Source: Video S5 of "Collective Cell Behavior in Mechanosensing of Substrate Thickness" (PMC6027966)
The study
The authors grow colonies of human MG63 osteosarcoma cells on soft (1 kPa) fibronectin-coated polyacrylamide hydrogels bonded to rigid glass, vary the gel thickness, and examine colony shape and gel deformation.

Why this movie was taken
It follows the gel surface beneath and around a colony on two gels of the same softness. Panels are labelled Thin (left, about 20 µm gel) and Thick (right, about 200 µm gel). The greyscale speckle is the widefield fluorescence image of 0.5 µm red fluorescent beads embedded in the gel; the cells carry no label. The overlaid dots appear to be the tracking grid: points laid evenly on the first image and then moved with the gel by image cross-correlation (the dot colours are not explained in the paper). Cells were plated 2 days before imaging. In the study's time-lapses, images were taken with a 10x objective every 18 min for 94 h; the exact span of this file is not stated, and no clock or scale bar is visible in the frames supplied.

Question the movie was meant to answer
How does the gel surface move over time on each gel, in which directions, and where in the field?

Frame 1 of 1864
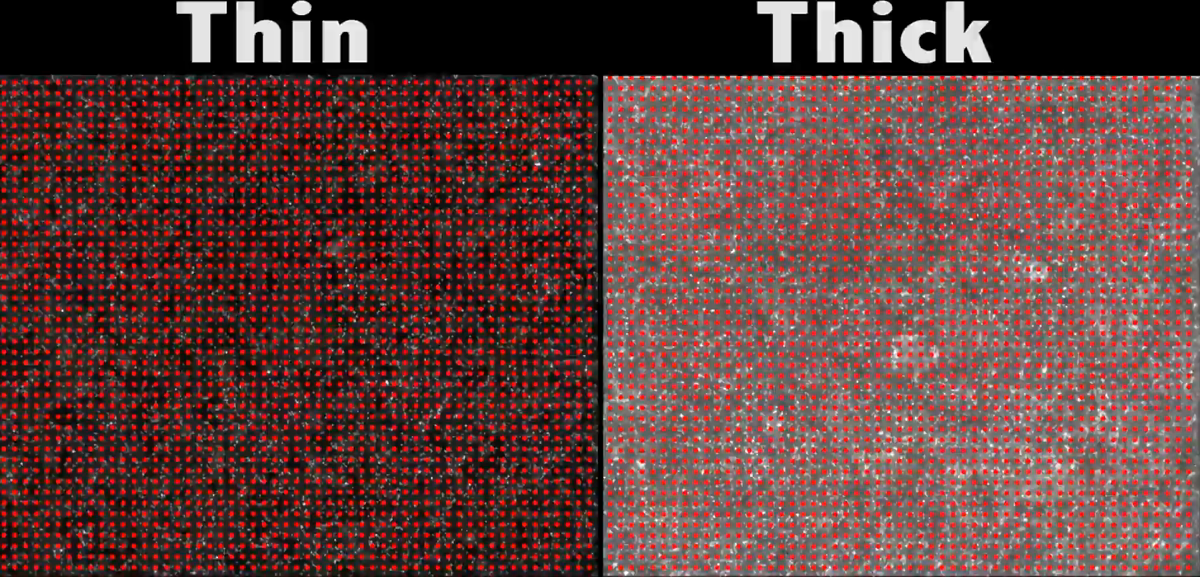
MG63 osteosarcoma cells, plated two days earlier, sit unlabelled on each gel, so only the beads in the gel can reveal what they do. In adherent cells generally, integrins grip fibronectin and link it to actin, while myosin II pulls on the actin and drags the adhesions, and the gel under them, inward. Cadherin junctions, where cells make them, can pass that tension between neighbours, so a colony may pull over longer distances than one cell can.

Both gels have the same 1 kPa softness, but each is bonded to rigid glass. About 20 µm down, the glass should resist shear and confine displacement close to the pulling cells; about 200 µm down, it should let the surface move further and carry strain well beyond the colony. The movie tests whether cells can deform, and so perhaps sense, that depth.

Tracking starts here: the points form an even lattice on both gels because they were laid down that way, so no displacement is measured yet. This is not a force-free state, since the cells have probably been pulling already; later motion will show only change from now. The colony's outline cannot be located, and the thick gel's brighter haze probably comes from out-of-focus beads at depth, not from cell activity.

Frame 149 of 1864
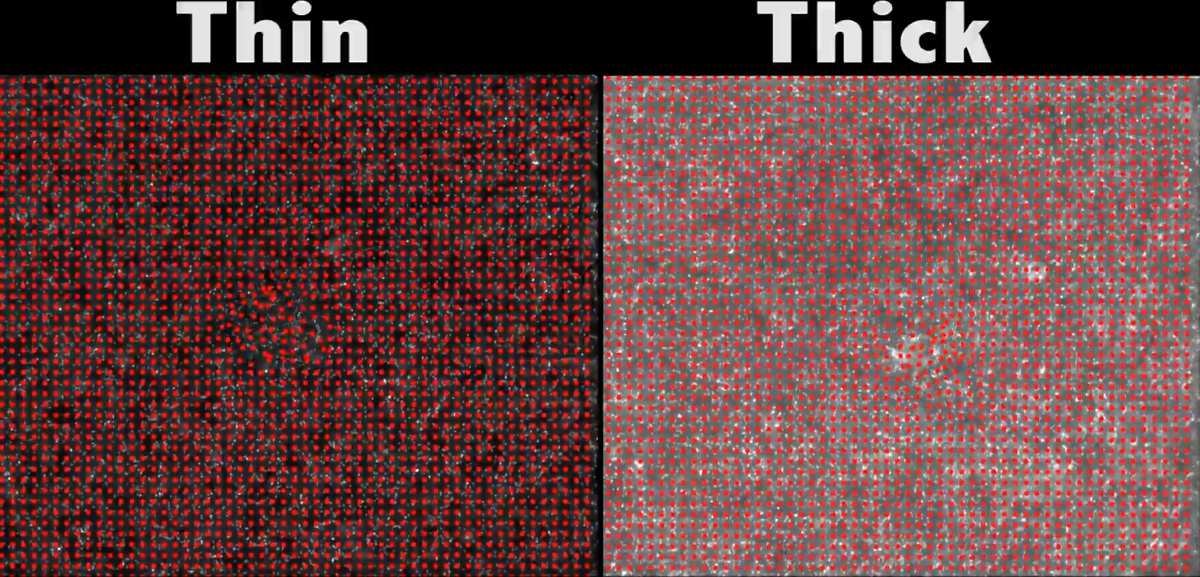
The cells on both gels are now straining the surface beneath them, which gives the first sign of where each colony probably lies, though not its outline. On the thin gel the even lattice breaks up early in one roundish patch, which widens and then stays about the same size while its points keep rearranging. The points bunch and leave gaps but share little direction. Actomyosin may be gathering gel toward several adhesion sites, or the tracker may be losing small movements under the cells. The lattice stays regular close to the patch, consistent with nearby glass confining the strain.

The thick gel distorts later, beside a bright bead cluster that itself changes shape and probably lies beneath the colony. Neighbouring points there move together and mostly inward, and the area shifted by more than about 3 µm is already larger than on the thin gel (about 8,000 against 5,000 µm²). That is the first hint of the longer reach expected when glass is far below, although colony size and contractility are unknown and few points have moved so far.

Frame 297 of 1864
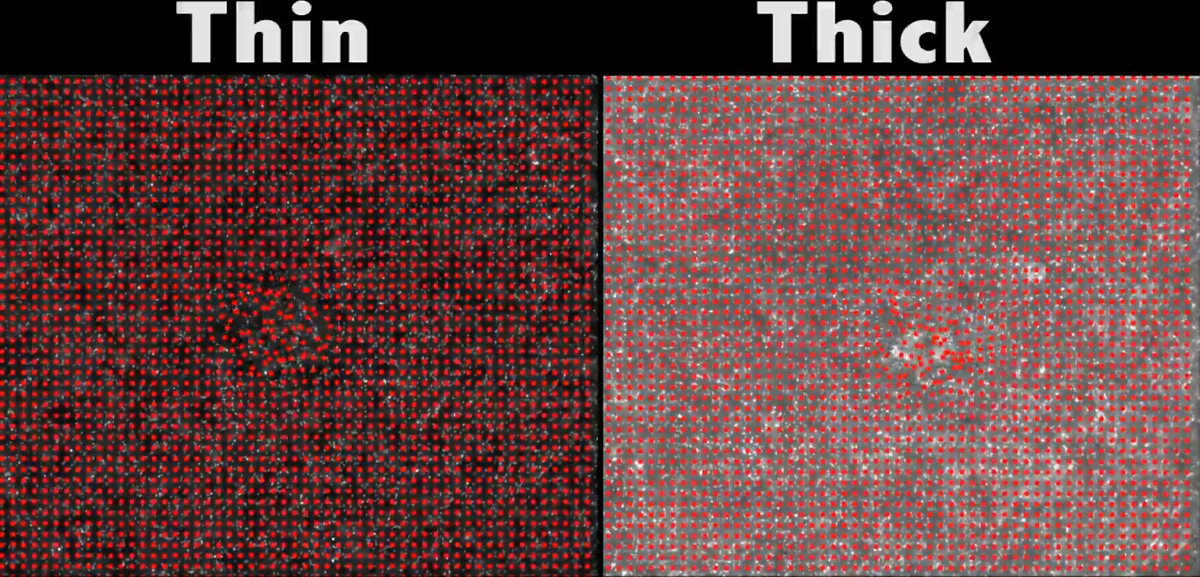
The cells on the thick gel are now pulling harder and shifting where they pull. Beside the bright bead cluster, points gather into a narrow band, with rows on either side bending toward it, so gel is being drawn in from both flanks; pull along one axis or a crease in the compressed surface would both fit. The band then loosens while distortion grows on the cluster's opposite side. The strained area does not shrink as this happens but roughly doubles over the interval, to about 18,000 µm². The cells have therefore probably moved and added load, with some adhesions letting go while others took it up, rather than relaxing overall.

Around this core the rows bend inward gradually, out to about 90 µm, so the longer reach expected with distant glass is becoming clearer. On the thin gel the disturbed patch widens only slightly. Gaps open just inside its rim as points crowd inward, consistent with some net inward pulling, yet the lattice turns regular almost at once outside. Colony size and contractility remain unknown, so thickness is not proven as the cause, and single points in both cores may be mistracked.

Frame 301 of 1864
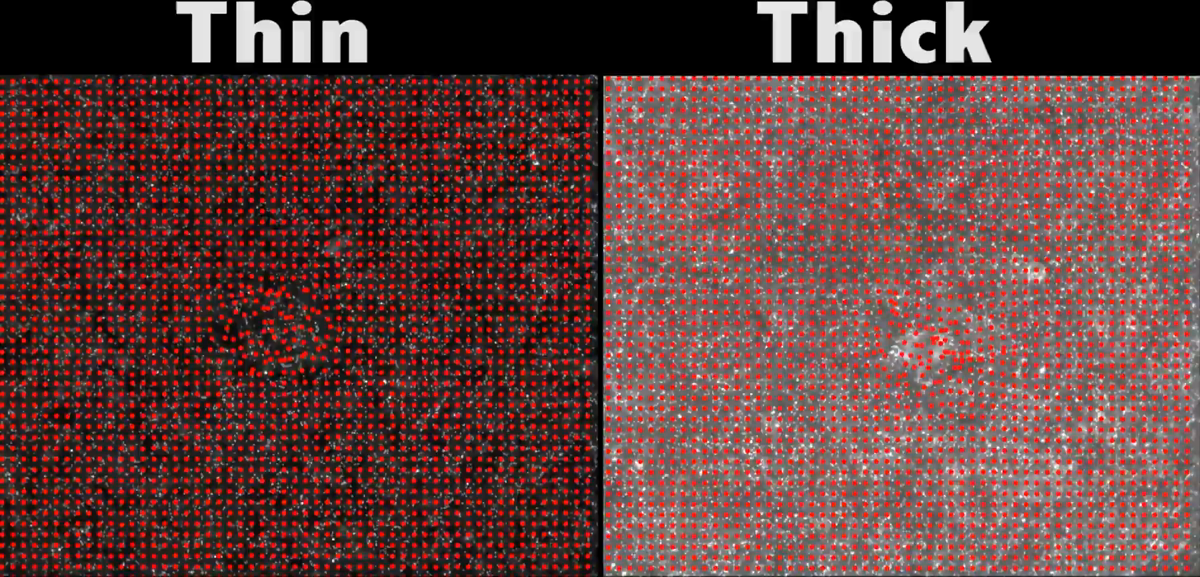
The cells on both gels hold essentially the same pattern of pull over this short interval. If the file spans the full 94 h, these few frames cover roughly one 18 min imaging step. Traction that persists while its fine distribution shifts would fit adhesions turning over and actomyosin tension fluctuating within a stable cell group, though neither can be seen here.

On the thin gel, points inside the patch shift by only a micrometre or two without a shared direction, while the gaps inside its rim and the regular lattice just outside remain. On the thick gel, the bent rows around the bright bead cluster keep their shape, so the load on the wider gel has probably changed little. The whole picture, including untouched gel, sharpens at this step because of video compression, so the slight changes in the cluster cannot be credited to the cells. The interval gives no new evidence about thickness.

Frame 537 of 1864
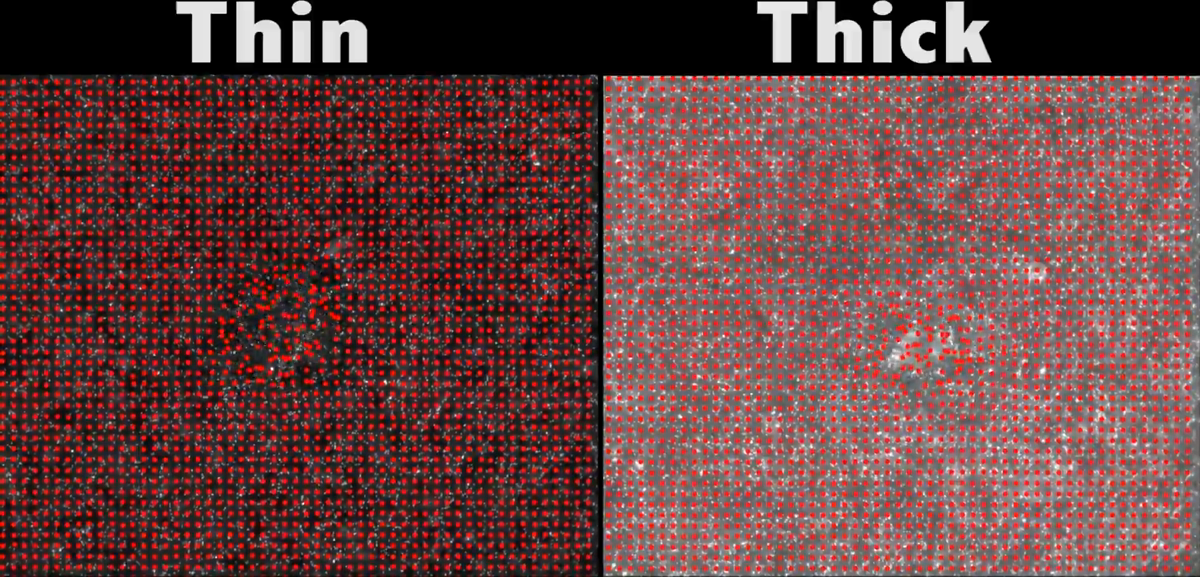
The cells on the thin gel now strain a larger area, so their group has probably spread, moved or gained pulling members. The disturbed patch nearly doubles, to about 18,000 µm², growing stepwise, first away from the nearby hazy spot and later toward it. Newly disturbed rim points are better evidence of changed traction than the continued shuffling inside. The wide gap among points along one flank partly fills, so the inward crowding noted earlier was not steady; adhesions may have let go there, or tracking may have slipped. Just beyond the new rim the lattice is still regular, so strain remains confined even as the loaded area grows.

On the thick gel, the pull spreads around the bright bead cluster: points below it scatter while the band beside it loosens. Nearby rows still bend gradually and the strained area grows only slightly, to about 20,000 µm², so the gentler falloff persists without a clearly longer reach. A smaller disturbed core on the thick gel thus moves as much surface as the wider patch on the thin one. If the file spans 94 h, this interval lasts roughly 12 h, ample for cells to migrate or reorganise adhesions.

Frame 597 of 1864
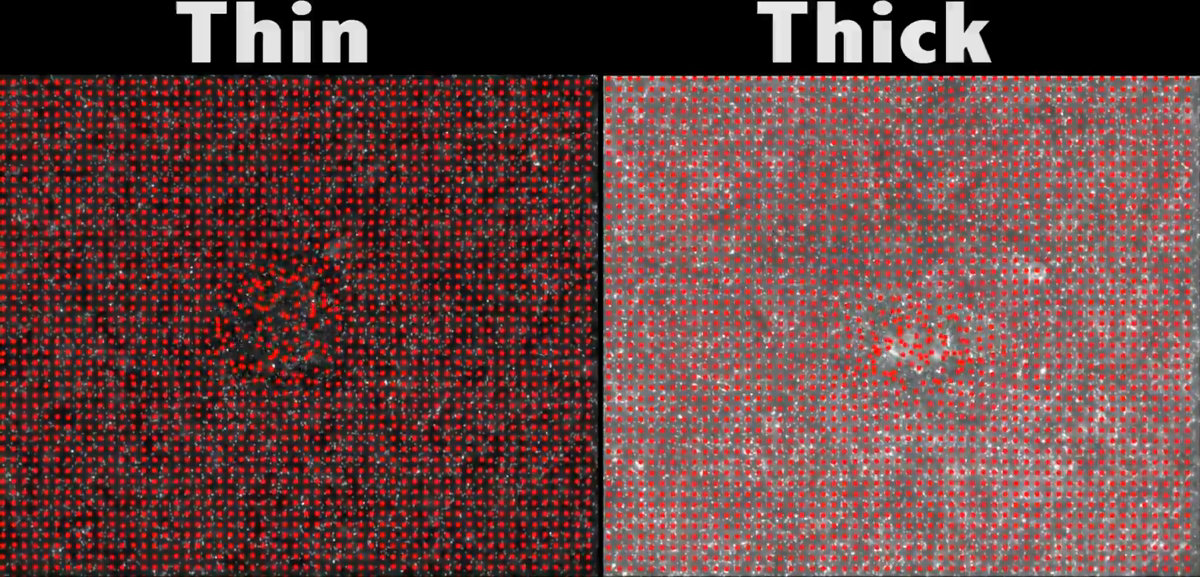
The cells on the thick gel are now pulling harder, mainly from the flank away from the neighbouring bright spot and from above. Neighbouring points there move together, and the strained area grows by about a quarter, to some 25,000 µm², over what would be about 3 h if the file spans 94 h. The bright bead cluster gradually becomes lower and more broken up, and nearby points rearrange with it, so the cells are probably reshaping the surface as they draw gel inward, perhaps partly in height. Because more of the surrounding gel has moved, force has probably risen, although a changed arrangement of adhesions could contribute.

On the thin gel, the cells are redistributing their pull rather than enlarging the strained area. The patch keeps nearly the same outline, while its lower margin, on the side away from the hazy spot, loses points in the first half of the interval and stays sparse. Points elsewhere inside bunch into short chains. This fits some adhesions strengthening or shifting along one edge as others release, although unreliable tracking could produce similar jumps. The surrounding lattice stays regular, so the earlier growth has paused and strain remains confined.

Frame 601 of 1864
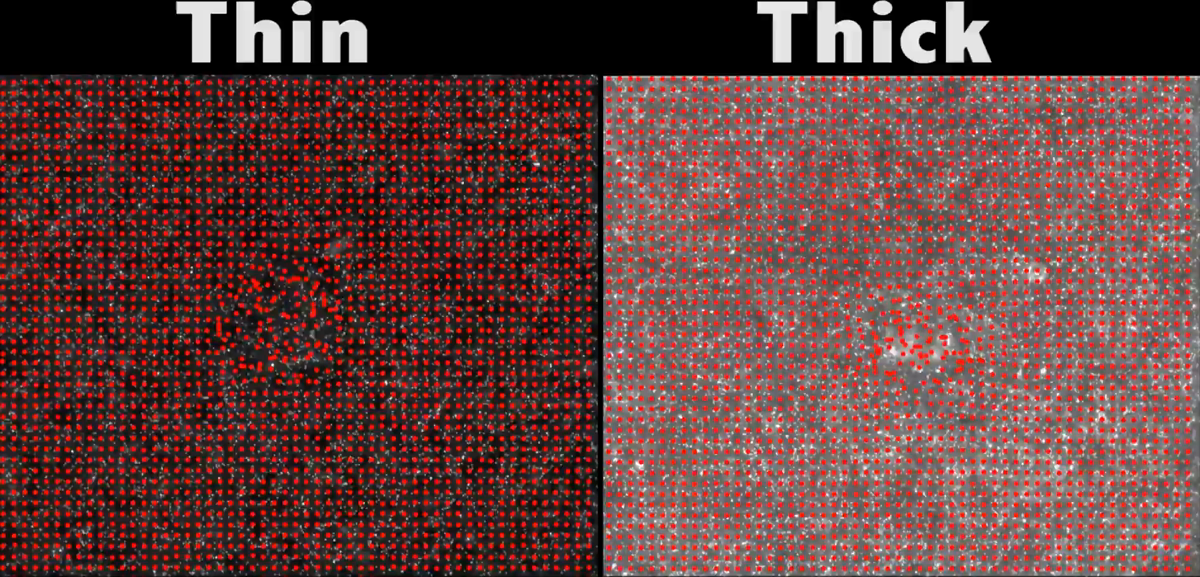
The cells on both gels keep the same overall pattern of pull over this short interval, probably about one 18 min imaging step if the file spans 94 h. On the thin gel, the strained patch keeps its outline and the lattice beyond it stays regular, while interior points shift in unrelated directions, some chains dissolving and others forming.

A continuous elastic sheet should carry neighbouring points together, so much of this shuffling is probably failed tracking beneath the cells. That weakens my earlier reading of the interior bunches as gel gathered at separate adhesion sites. A short chain at the patch's far flank, away from the hazy spot, persists and is a somewhat better candidate for sustained strain.

On the thick gel, the inward-bent rows hold and may tighten very slightly, so the increased pull of the last interval continues. The bright bead cluster looks more joined up, but the whole picture sharpens at this step because of video compression, so that is not evidence that the cells reshaped it.

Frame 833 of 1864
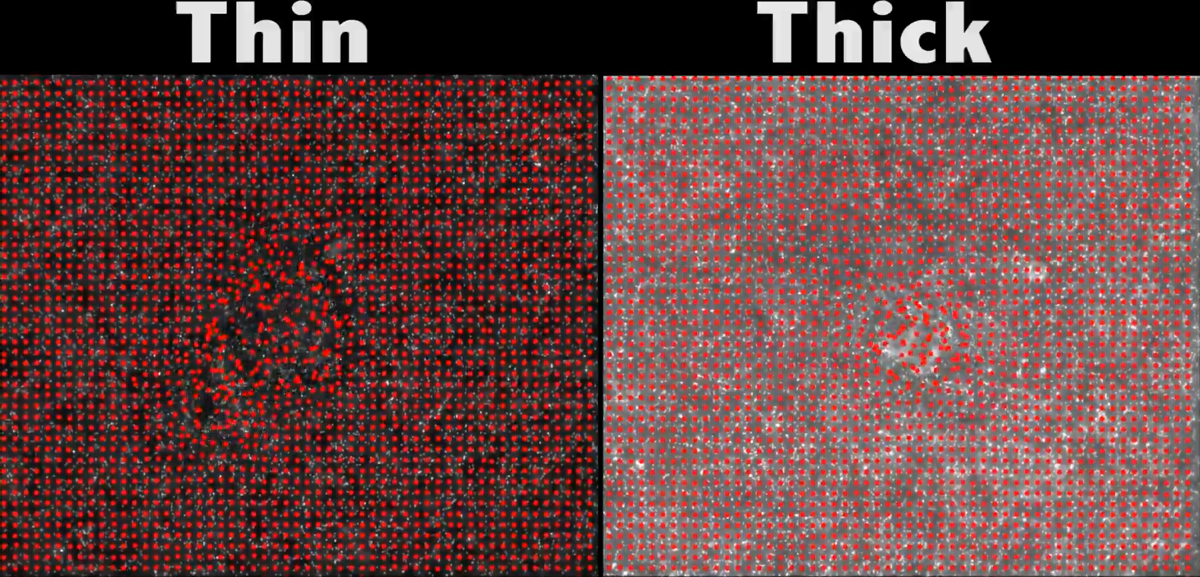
The cells on the thin gel are now loading new ground, probably because one or more have spread or crawled out from the group. After a quiet start, points scatter at the patch margin farthest from the hazy spot, and the disturbance extends outward into a lobe joined to the original patch. Because the old area stays distorted, this is expansion more than the whole group moving: the strained area more than doubles, to about 39,000 µm². A companion phase-contrast movie of this field shows the group flattening and elongating in the same direction. Later, the margin near the hazy spot also gives way. Points crowd where lobe and patch meet, but tracking there may be failing; the flank chain I favoured earlier as sustained strain does not keep its form. Even around the lobe, the lattice soon turns regular, so strain remains local.

On the thick gel, the cells first tighten and then ease their pull. The inward-moving area grows by about a third early in the interval, to some 37,000 µm², then falls back to about 31,000 µm² while the core points regroup. Partial elastic recoil as some adhesions released would fit, and the gently bent rows persist. This would take roughly 12 h if the file spans 94 h.

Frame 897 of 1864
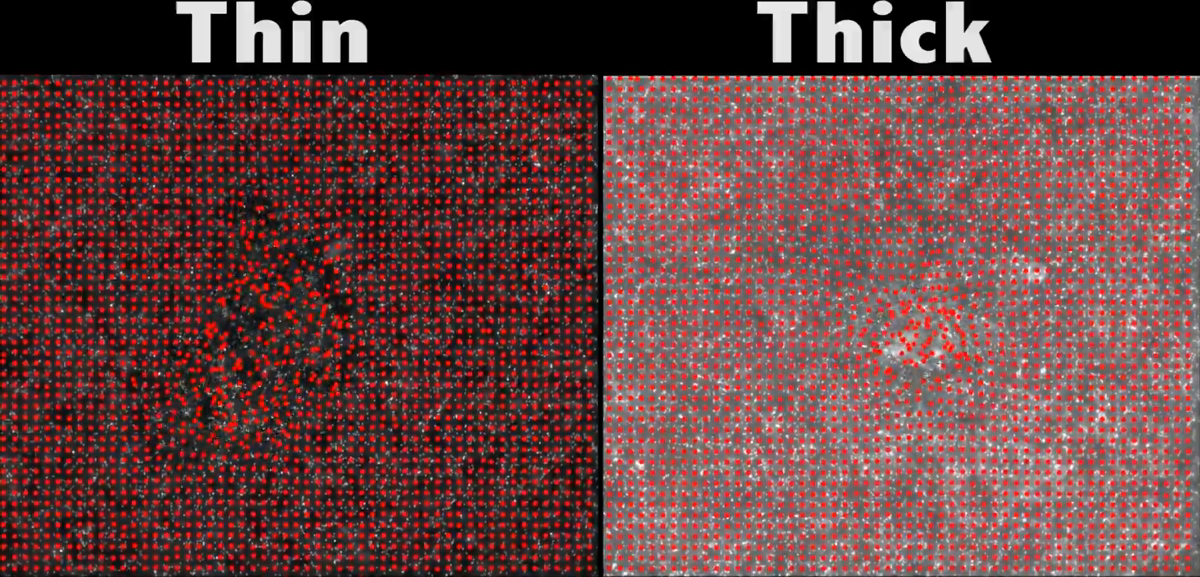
The cells on the thick gel are now strengthening their inward pull after easing earlier. Rows above the core, beside it and below it all move toward it together, and the strained area grows by almost a third, to about 40,000 µm². Points also leave the bright bead cluster and regroup on its far side, although tracking over the cluster may be slipping; the coherent movement of the surrounding rows is the firmer sign of increased traction.

The cells on the thin gel are pulling at a second front, at the opposite end of the group from the earlier lobe. Beside the hazy spot, points scatter early just outside the margin. A narrow arm of disturbed gel then forms, with a gap among points at its tip and points crowded behind it, and changes little afterward. This would fit one cell extending or crawling out and hauling the gel back; a companion phase-contrast movie of the field shows a rounded cell jutting from that end. Gaps also open along the rim just below the hazy spot. The lobe stays distorted, so the loaded area is elongating rather than shifting as a whole, and the lattice close to the arm remains regular. All this would take roughly 3 h if the file spans 94 h.

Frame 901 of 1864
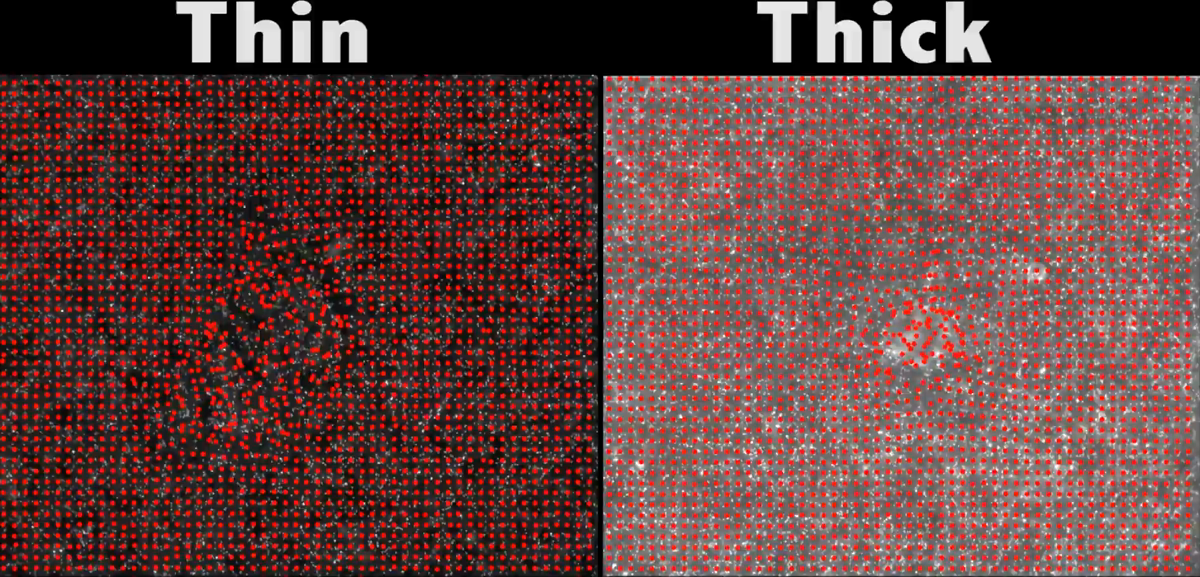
The cells on the thick gel are probably keeping up the stronger pull seen in the last interval, and perhaps tightening it slightly. Just above the bright bead cluster, points in several successive rows sit closer together side by side, while those rows still dip toward the cluster. Because neighbouring points move coherently, this is better evidence of real gel strain than the scattered core, where points change places around a gap on the cluster's upper flank. Actomyosin gathering gel toward that side would fit, but this is probably only one 18 min step if the file spans 94 h, and the picture sharpens at this point because of video compression. The rows farther away keep their shape, so the reach has hardly grown.

On the thin gel, the cells hold the elongated loaded area, with both the lobe and the arm beside the hazy spot. Points behind the arm's tip are less crowded than before, so the hauling I proposed there is not firmly supported: the crowding may have been mistracking or brief traction. The lattice outside stays regular.

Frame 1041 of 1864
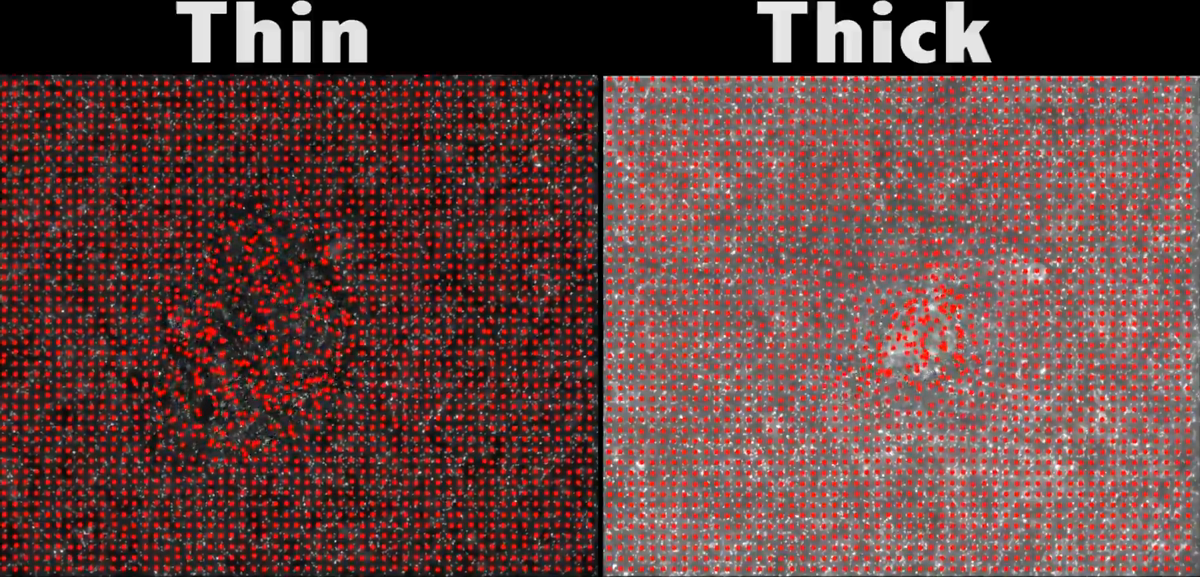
The cells on the thin gel are now loading the bay between the earlier arm and lobe, so the strained area is becoming rounder rather than longer. The arm and lobe stay distorted while, mainly in the second half of the interval, points along the intervening flank lose their lattice. Cells have probably spread or shifted into this concave edge; a companion phase-contrast movie of the field shows cells bulging from that flank. Cohesive tension can smooth a colony's outline, but one migrating cell would look similar. A small gap among points in the lobe persists, but it need not be a stretched or tilted patch of gel, because the tracker is unreliable there. Outside the new flank, the lattice soon turns regular again.

On the thick gel, disturbance spreads early from the bright cluster to two opposite sides, while the inward-moving area keeps widening, to about 50,000 µm², slightly more than on the thin gel. Rows above remain drawn together and bent over several spacings, and inward movement now reaches about 125 to 145 µm from the core's centre. The cells may be pulling along a longer axis, but core points could be mistracked. This would take about 7 h if the file spans 94 h.

